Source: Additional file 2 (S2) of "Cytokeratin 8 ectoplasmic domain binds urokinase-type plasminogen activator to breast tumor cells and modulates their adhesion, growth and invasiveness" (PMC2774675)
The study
The authors use a monoclonal antibody (anti-CK MAb) that recognises an epitope on the part of cytokeratin 8 exposed outside the cell. They test whether cytokeratin 8 is involved in plasminogen activation by urokinase-type plasminogen activator, and in adhesion, invasion, cell cycle and proliferation of cultured human breast tumor cells.

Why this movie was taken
It is the no-antibody control for the adhesion experiments; a companion movie shows cells with the antibody. MCF-10A neoT cells (human breast epithelial cells transformed with c-Ha-ras) were detached, resuspended in serum-free medium and seeded on a fibronectin-coated surface. Single panel, greyscale transmitted light without fluorescent markers; the methods describe differential interference contrast on an Olympus IX81 inverted microscope, probably used here too. Scale bar 100 µm. No clock is printed, and the frame interval and total duration are not stated; the related adhesion assay followed cells for minutes to hours after seeding.

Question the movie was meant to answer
How do untreated cells behave on fibronectin over time after seeding, in position, shape, attachment and contact with one another?

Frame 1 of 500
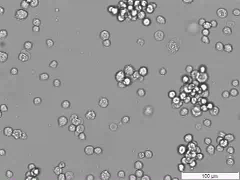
These MCF-10A neoT cells, breast epithelial cells driven by oncogenic Ras, have only just been seeded and have not yet spread. Nearly every cell is a smooth sphere about 12–20 µm across with no lamella, the shape expected when detachment has removed substrate anchorage and cortical actomyosin tension rounds the cell. Many sit singly or in pairs, while others form clumps several cells deep, where bright, overlapping cells rest on neighbours rather than on fibronectin. These clumps could be incompletely dissociated epithelium or cells that stuck together in suspension. A few blurred cells lie out of the focal plane, probably still settling, and one large, pale, granular cell may be damaged or unusually flat; a single frame cannot say which.

In other adherent cells, integrins such as α5β1 bind fibronectin, cluster and signal through FAK and Src, and Rac- and Arp2/3-driven actin then pushes out lamellipodia, while cadherins strengthen contacts between cells. Surface cytokeratin 8 may influence this, partly by binding plasminogen and promoting plasmin formation near the cell. With no antibody covering its epitope, this control shows the baseline: whether cells attach, flatten, migrate and join neighbours. Round shape alone does not reveal whether the first integrin bonds have already formed.

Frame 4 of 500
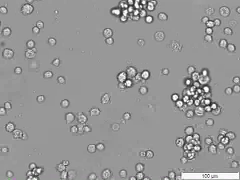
Most cells are still held weakly, or not at all, by the fibronectin: in one step, singles, pairs and whole clumps are carried roughly the same way, about 5–10 µm, while specks on the substrate and a few pale, round cells hardly move. A shared direction points to passive drift in the medium or rolling rather than crawling, which would be independent and polarised. The stationary cells may already have load-bearing integrin bonds, although they have not visibly spread.

Cell–cell bonds appear stronger than these first substrate contacts, since pairs and chains travel together. They are still flexible: in one small group left of centre, a trailing cell swings round beside its neighbours, and the lowest large clump packs more tightly. The blurred cells have left their places, probably settling or floating away.

Almost all cells remain rounded, without clear lamellipodia. The large granular cell has lost its distinct rim, making damage more likely than spreading.

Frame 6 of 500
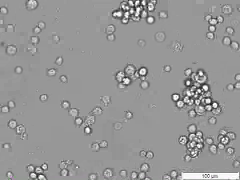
Loose neighbours are now being gathered into contact while most cells still slide over the fibronectin. Singles and pairs again shift together by roughly 5–10 µm, so passive drift remains the best explanation. Left of centre, however, separate cells and a small cluster have rearranged into a branched, touching chain, with one brighter cell at its end probably sitting higher. Collisions during drift probably start these contacts; whether cadherins then hold them cannot be seen here.

Anchorage is uneven. The small group beside the lowest large clump and a few pale, round cells hardly move, while that clump slides closer to the group. The largest clump keeps its left flank in place as its upper lobe tilts inward, suggesting local anchorage or inertia with loose internal contacts. Near the lower left edge, a tight stack has opened into side-by-side cells, perhaps by settling. No lamellipodia are convincing, so contact between cells is changing before any visible spreading.

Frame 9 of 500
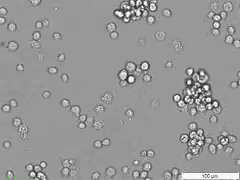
Contacts made by drifting together are being tested as cells are carried along, and some hold better than others. In the chain left of centre, two granular cells that were touching separate, so that contact was only collision or weak adhesion. The chain's own small cells stay gathered beside the other granular cell, and the bright end cell swings in beside its neighbour and loses some brightness, probably by settling toward the fibronectin. The large smooth cell at the head of the chain draws out a short, pointed tail that reaches the nearest small cell. Drift pulling on an adhesive contact, a bleb, or an early active protrusion could each make this tail. In the small central cluster, the lower cells move up and pack closer to their neighbours.

Most singles and pairs again shift together by about 4–8 µm, consistent with passive drift. The large clumps move less, and the pale, round cells above centre hardly at all, so resistance to movement remains uneven; clump weight or early integrin bonds could explain it. Several granular cells have ragged edges, possibly blebs, but none shows a clear lamellipodium.

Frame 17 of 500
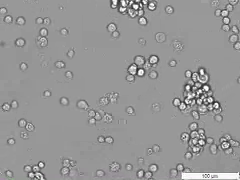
Unequal hold on the fibronectin is now sorting these still-rounded cells, and the drift is joining some groups while pulling others apart. Many singles, pairs and the small central cluster travel the same way by roughly 10–18 µm, the cluster largely keeping its arrangement, whereas two singles on the left, the pale round cells and the two large clumps at right barely shift. In the upper right, a moving string catches up with slower neighbours and closes the gap into one longer chain; the two granular cells left of the central cluster also meet. By contrast, a small granular cell at lower left stays put as its partners move off, probably because it holds the substrate more firmly than it holds them.

Contacts remain pliable: in the chain left of centre, a cell briefly brightens beside its neighbours, probably by riding up, then lies side by side with them again. The large smooth cell beside it keeps its pointed tail through the interval, still directed at the chain. A tail that outlasts several images is more than a passing bleb would usually give, so tension on a retained contact, or a polarised protrusion, is likelier. Without lamellipodia or flattening elsewhere, early integrin bonding remains only a guess, even for the stationary cells.

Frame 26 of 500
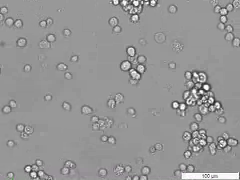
These cells now move less as one sheet: many cells on the left still drift toward the middle and downward by about 5–16 µm, while the upper-right chain, the pair above centre and the central cluster shift the opposite way or upward. Converging flow in the medium could do this; so could cells pulling on one another, but most remain round and without clear lamellipodia, so passive motion still fits best.

The central cluster holds its arrangement for most of the interval, then turns and packs together near the end, its brightest cell swinging from the upper right to the top. A loosely held group rolling or slipping in the flow would turn like this; tension between the cells could add to it, and the movement alone cannot separate them. At upper left, a cell swings round its granular neighbour without losing contact, and the tip cell of the largest clump tucks in beside the others.

The smooth cell beside the chain left of centre stays teardrop-shaped, its point toward the chain although a gap separates them in places, so pulling on a contact cannot fully explain the shape and the cell's own cortex may be holding it. At lower left, the two partners that had moved off are back against the small granular cell, so my earlier reading of a firm separation is weakened. Contacts keep forming and slipping, while the pale, round cell and large granular cell above centre remain fixed.

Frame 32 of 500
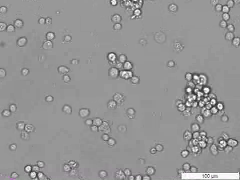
The clusters are still held to the fibronectin at uneven points and turn about those points, while their cells stay in contact. The central cluster swings on round: its bright top cell travels about 35 µm, whereas the cell at its opposite tip moves only a few micrometres. That difference suggests a pivot, perhaps one cell with early integrin bonds, though uneven flow on a loose group could do the same.

Contacts are also growing closer. At upper left, a cell from the edge joins a pair to make a chain of three, and two singles left of the central cluster draw together. The bright pair flanking the largest clump tucks in and dims, probably by settling. The teardrop-shaped cell beside the chain left of centre loses its point and rounds up, so that polarity was reversible, whatever made it. The lowest large clump and the pale, round cell above centre barely move, and no cell shows a clear lamellipodium.

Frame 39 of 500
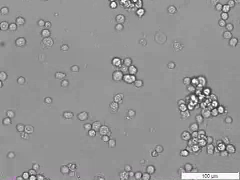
Neighbouring cells now move in opposing directions, and the result is more contact. At upper left, a pair moves up about 5 µm and meets the smaller pair above it, making a chain of four, while a single beside it travels roughly 16 µm downward. A uniform current cannot do both; uneven flow, early crawling or pulling through unseen protrusions could, although the cells remain round without clear lamellipodia.

The chain left of centre also meets the pair below it. The largest clump becomes more compact as its top drops several micrometres over a nearly stationary base and a bright flank cell tucks in. Contractile cell–cell adhesion might produce this, but settling would look similar.

The central cluster shifts about 10 µm with its arrangement intact, including the tip I took for a pivot, so any anchorage there was weak or temporary. The pale, round cell above centre stays fixed; it is paler and slightly wider than at the start, so it may be a dying cell stuck to the surface rather than a well-anchored one.

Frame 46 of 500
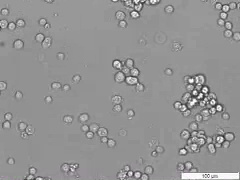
The rounded cells still share a moving layer of medium more than a firm hold on fibronectin. Many cells on the left and centre travel downward, by about 5 µm for the central cluster and up to 26 µm for loose singles, while the upper-right chain moves up. Opposed movement of unspread cells fits slow circulation in the dish better than crawling, though crawling is not excluded.

Some bonds yield under this load: the chain of four at upper left splits into its two original pairs, so that contact was weak. The six-cell chain left of centre stays together. Beside the nearly still lowest clump, a small group swings upward 13–20 µm, so the anchorage I suggested for it at frame 6 did not last. The largest clump pushes one flank cell outward, so it is rearranging rather than steadily compacting.

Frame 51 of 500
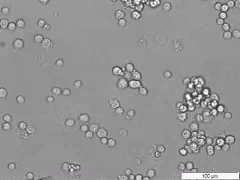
Some cells are now deforming their own surfaces, while most still drift as unspread spheres. At the lower-left margin of the largest clump, a fairly smooth cell becomes ragged and knobbly as it moves outward by about 10 µm. In the pair below the central cluster, the granular cell turns lobed, then oval, and the single beside it carries a pale bulge that shifts and widens. These are probably blebs, where cortical actomyosin pressure lifts the membrane. In other cells blebbing can precede lamellipodial spreading, but it can also signal injury; persistence or flattening would help tell them apart.

Drift continues unevenly: the central cluster and many left-hand singles travel downward by about 7–12 µm, the cluster largely keeping its arrangement. The six-cell chain scarcely moves, so it may be better anchored, though slower local flow would look the same. The largest clump's left flank tucks back in, so its outward shift at frame 46 was temporary.

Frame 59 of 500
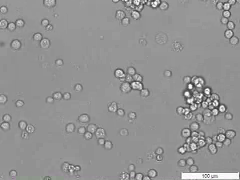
The blebs suggested at frame 51 now behave as reversible surface protrusions, so at least some of these cells probably still have a working contractile cortex. The ragged cell at the lower-left margin of the largest clump becomes smoother, turns knobbly again, then draws about 10 µm back against its neighbours. The granular cell of an upper-left pair loses its uneven margin, and the single below the central cluster keeps only a small remnant of its bulge. Membrane pushed out by pressure and pulled back by a rebuilt actomyosin cortex would explain this, although a cell turning over could look similar. The lobed granular cell next to that single changes its lobes from image to image but has not smoothed.

Attachment has not visibly advanced. The central cluster slides about 3–7 µm while its cells stay together, and the end cell of the upper-right chain swings below its neighbour, lengthening the chain. The six-cell chain's lower pair shifts about 6 µm, weakening my suggestion that it was better anchored. No cell has flattened.

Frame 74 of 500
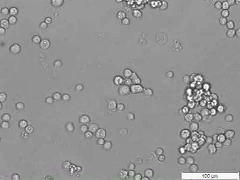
Some cells now appear to shift from rolling spheres to shape changes they probably drive themselves, most clearly where they touch. In the central cluster, the upper-right cell turns angular and then stretches to about twice its width. The bright lower cell becomes polygonal, with a flatter face against its large neighbour, and a narrow point of contact joins it to the outer cell. These shapes build progressively and persist, so actin-driven protrusion and tension across adhesive contacts explain them better than drift, although a stacked cell settling could contribute. Cadherins may hold these contacts, but are not visible here.

The granular cell below the cluster loses its lobes, rounds up briefly and ends with a faint, uneven margin: probably more blebbing, though an early lamellipodium is possible. Its square outline partway through follows the blocks of the compressed image, so I do not read it as a cell shape.

Elsewhere attachment remains weak. At upper left, a chain's end cell swings up roughly 24 µm to meet a single, and the pair nearby rotates without separating. Most singles remain round, so substrate spreading is not yet general.

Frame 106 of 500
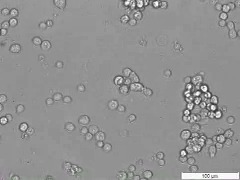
Attachment now seems to be taking over from drift. Most singles, pairs and the central cluster move only a few micrometres over an interval in which they earlier slid 10 µm or more, although slower flow alone could also calm them. Some cells are beginning to spread. Beside the lowest large clump, one cell elongates away from its neighbours and keeps a tapered free end. At the top of the largest clump, a cell dims and broadens into an angular, granular shape, and the big cell at the upper edge draws out a blunt point. In other cells, integrin bonds to fibronectin let actin protrusion hold such shapes; that probably applies here.

Contacts persist too: the central cluster keeps its polygonal cells, and two cells in the upper-right chain lengthen along a shared contact. Most singles stay round, and the granular cell below the cluster has smoothed again, so its uneven margin was probably blebbing rather than a lamellipodium. The large pale cell fades almost to an outline, making it probably a dying ghost and its immobility poor evidence for integrin anchorage.

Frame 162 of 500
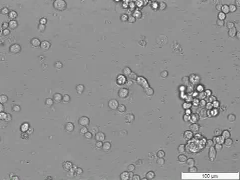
The cells are now remodelling their contacts through changes in their own shape, more than being carried by drift. In the central cluster, the bright polygonal cell lengthens into a curved body whose inner end swings upward early in the interval, keeping its outer partner attached. Its large neighbour loses the flat contact face, then slips several micrometres away and rounds up. Cortical tension and protrusion probably overcame a weak bond, so that contact was not a stable junction. Meanwhile the upper-right cell that had stretched at frame 74 becomes thin, faint and angular, spanning the space between the top cell and the curved one. It is one of the few cells here that looks flattened, though it may be drawn out by its neighbours as much as spread on fibronectin.

The lowest large clump does the opposite: its lobed margin smooths and its cell boundaries blur, mostly near the end. Actomyosin tension acting through cadherins compacts other epithelial aggregates this way, though stacked cells settling could contribute. A bright cell at its lower-left edge dims and broadens, probably settling onto the fibronectin.

The tapered cell beside that clump stays elongated and lengthens slightly, supporting real attachment there. However, the cell at the upper edge has rounded again and the one atop the largest clump nearly so, so I read frame 106's spreading in both as transient. Most singles remain round.

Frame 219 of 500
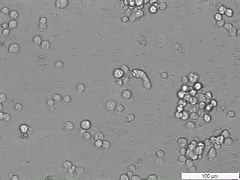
The larger aggregates are loosening, so their cell–cell bonds still give way to movement and tension. The lowest large clump regains a scalloped margin early in the interval, and its single cells then become distinct again; the compaction I described at frame 162 was transient, not a maturing epithelial contact. In the largest clump, cells at the lower left edge shift outward and part of the bright left flank dims, probably as stacked cells move down toward the fibronectin.

Elsewhere, contacts persist or form. In the central cluster, the curved cell and its outer partner bend into one arch, mostly in the second half, and the partner lengthens along it, suggesting shared cortical tension across a durable bond. The two groups of the upper-right chain touch again.

Self-driven shape change remains reversible. The cell that slipped from the central cluster draws out, then nearly rounds up; the tapered cell shortens from about 28 to 22 µm and broadens, probably contracting while anchored. One left-hand cell now shows a thin tail.

One cell is probably failing rather than spreading. Left of the lowest clump, the smaller cell of a pair loses its dark rim and widens from about 12 to 16 µm into a smooth, pale disc, as expected if it swells with water; thin spreading is less likely because its outline stays circular. General spreading has not begun.

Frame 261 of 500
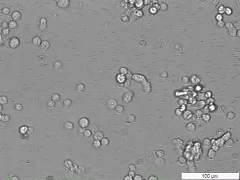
Some cells now appear to reshape their shared contacts, and one seems to be spreading. At the upper-left margin of the lowest large clump, a round cell turns angular, extends down along its neighbour as a wedge by mid-interval, then becomes broad and faint with an indistinct margin. Thinning onto fibronectin, as actin protrusion is held by integrins, would explain this best, although blebbing or damage could also fade its outline.

Elsewhere, the upper-left vertical pair loses the notch between its cells and becomes a smooth oval, while two bright cells in the largest clump draw into one rod about 23 µm long, which persists and swings outward. Contact tension, perhaps with cadherin bonding, probably drives both; cell fusion cannot be inferred. The arched pair stays joined.

The cell that slipped from the central cluster lengthens into an oval, but the tapered cell shortens and nearly rounds, and the left-hand tail is withdrawn, so polarity is still reversible. Most singles remain round.

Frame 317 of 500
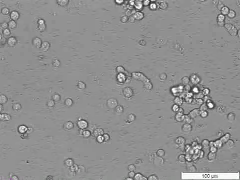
The largest clump is opening into a ring, as its cells trade bulk contacts for stretched links around a space. A narrow cleft is already there at the start; through the middle of the interval the left and lower cells shift outward and widen it to a gap roughly 35 µm wide and 15 µm deep. From about the midpoint, one lower cell turns angular and draws out along the gap's edge, and by the end it bridges the lower cells and the right flank. Outward protrusion or traction, with tension across retained adhesions, probably shapes it; settling of stacked cells may help open the gap. The two-cell rod thickens into a broad block, so that form was not stable.

Elsewhere, rounding wins. The broad, faint cell beside the lowest clump regains a distinct upper rim, though a faint veil still runs down to its neighbour, so the spreading I inferred at frame 261 was limited and partly reversed. The upper-left oval pair regains its notch late, and the cell that slipped from the central cluster becomes circular again. Cortical tension probably still outweighs adhesion in these cells. The arched pair stays joined, and most singles remain round.

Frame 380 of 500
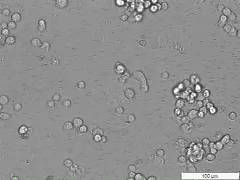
Several cells now appear to be failing while their neighbours round up, so the population is not moving steadily toward spreading. In the pair below the central cluster, the formerly granular, blebbing cell has become smooth, pale and round, about 19 µm wide against about 15 µm after its blebs smoothed. At about frame 333 it is suddenly replaced by scattered grains, most likely because a swollen cell burst; its small partner stays in place. The earlier blebs may therefore have been an early sign of injury rather than of spreading, although the cell was smooth for a long time in between. The round cell beside the lowest clump also loses its rim early and stays granular, so damage or blebbing fits its frame 261 fading better than spreading does.

In the largest clump, the bridging cell rounds up after frame 338, and a lower-left cell fades until its outline is lost, leaving the ring thinner there. The bright block narrows into a rod, swings upward and ends as two notched cells, so its cells had not fused. Cortical tension probably drives this rounding, which also separates the upper-right oval into two cells.

Contacts still form: one left-hand cell moves about 9 µm and links two neighbours into a chain of three. The arched pair straightens but stays joined.

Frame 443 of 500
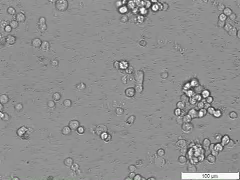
The cells are still pulling on their contacts while their grip on the fibronectin stays limited. In the largest clump, the bright upper-left flank folds inward by roughly 15 µm, mostly before frame 422, narrowing the top while the lower left edge stays nearly fixed. Meanwhile, two right-flank cells open outward. Contractile tension across retained adhesions fits this, though stacked cells toppling would look similar. The open space persists.

In the central cluster, the arched pair straightens into an upright rod, and its lower partner meets the large round cell. A thin, straight strand stretches from the small upper cells to the rod near frames 390–405, probably membrane or the edge of the thin cell under tension. The bright upper cell and a smaller neighbour become separately visible, probably because one had been stacked on the other. A former single nearby turns oval and angular, while a left-hand single grows a bulge, probably a bleb.

Damage continues. A small cell under the bright one in the cluster turns grainy at about frames 416–422 and leaves a pale, spotted patch. In the chain left of centre, a faint granular cell widens into a pale disc about 20 µm across, and the pale disc left of the lowest clump persists. All three probably are swollen or ruptured cells; thin spreading is less likely. Most singles remain round.

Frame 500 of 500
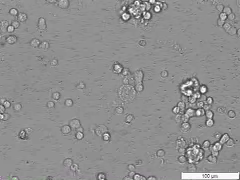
By the end, these untreated cells still remake their contacts more readily than they spread, and more of them appear to fail. In the central cluster, the large round cell keeps its rim until about frame 481, becomes grainy by frame 486 and then widens over the last images from about 18 to 30 µm, as a pale disc with a beaded margin around a denser centre. Swelling with blebs before rupture is the likeliest cause; rapid radial spreading on fibronectin cannot be excluded. The already granular cell at the upper left of the lowest clump stays a grainy patch. The pale disc left of that clump collapses between frames 450 and 457 and leaves a curled remnant, as a burst swollen cell or membrane blister would. The similar disc in the chain left of centre is smooth near frame 457 and grainy by the end, perhaps following the same course.

In the largest clump, the two right-flank cells swing downward while staying joined, the tip moving about 20 µm: a flexible, durable bond. Cells at its top alternately blur together and separate, so compaction remains reversible. The central rod regains its waist, and the angular single rounds up. Widespread spreading never became visible.

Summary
Cells that settle on fibronectin normally bind it through integrins, then use actin protrusion to flatten, while cadherins and cortical tension shape cell–cell contacts. These molecules are not visible here. Times are frame numbers, because the real interval is unknown.

At frame 1 the MCF-10A neoT cells are rounded singles, pairs and stacked clumps. To about frame 59 most are carried together, probably by medium flow, so contacts form and break largely by collision; one cell holds a pointed tail at frames 9–26. Median displacement over about 30 frames falls from 21 µm at the start to 3–4 µm by frame 96 and about 2 µm later. From frame 74 some cells turn angular or stretch, suggesting active cortical remodelling. Most singles then stay in place yet remain round.

From frame 106 to 317 the clumps loosen, compact and reopen. An arched pair stays joined, and the largest clump opens around a space. Elongation elsewhere mostly reverses. Some cells fail: one in a pair swells from about frame 180, another bursts near frame 333, and more turn grainy or pale after frame 400. General spreading never appears.

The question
Untreated cells first drift (frames 1–59), then hold their positions (from about frame 106), while clumps keep rearranging. Most stay round; angular, thin or elongated shapes are local and usually reversible. Contacts are made and lost throughout, but some last, notably the arched pair.

Attachment is only inferred from reduced movement, since weaker flow would look similar and no wash tests it. Migration is not convincingly shown. The companion movie with anti-CK antibody, of equal frame number, looks different: its cells drift less at first (about 7 µm over 30 frames) and many become flat, spindle-shaped or polygonal, at least fifteen in the field by frame 317. That fits the antibody favouring attachment and spreading, but each condition is one field, the cells began less clumped there, and the time scales may differ.

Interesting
First, control cells become positionally stable without flattening. Attachment and spreading can separate: hepatoma cells depleted of keratin 8 stayed round although firmly adherent on soft fibronectin gels (PMC3369864). High cortical tension, poor health, or surface cytokeratin 8 acting as a plasminogen receptor, as on carcinoma cells (PMC4264222), could each restrain spreading here. The last is uncertain, because serum-free medium should supply little plasminogen. Wash assays, paxillin imaging, myosin inhibition and an isotype antibody with and without plasminogen would test these ideas.

Second, the two arched cells bend, straighten and regain a waist together (frames 162–500). A few contacts may carry tension far better than others, or joined pairs may be recent daughters. I am fairly confident the pair persists, unsure why. E-cadherin and actin imaging, calcium removal and lineage tracking would separate these.

Third, several cells follow one course: a smooth, pale, swollen stage, then sudden grains or a remnant (frames 331–334 and 450–457). Osmotic swelling and rupture are likely, from serum-free stress, detachment injury or illumination. Fine dark particles also settle over the field from about frame 106; debris or contamination is possible, though cells in the companion spread despite similar particles late on. Propidium iodide, annexin V and unilluminated controls would decide.

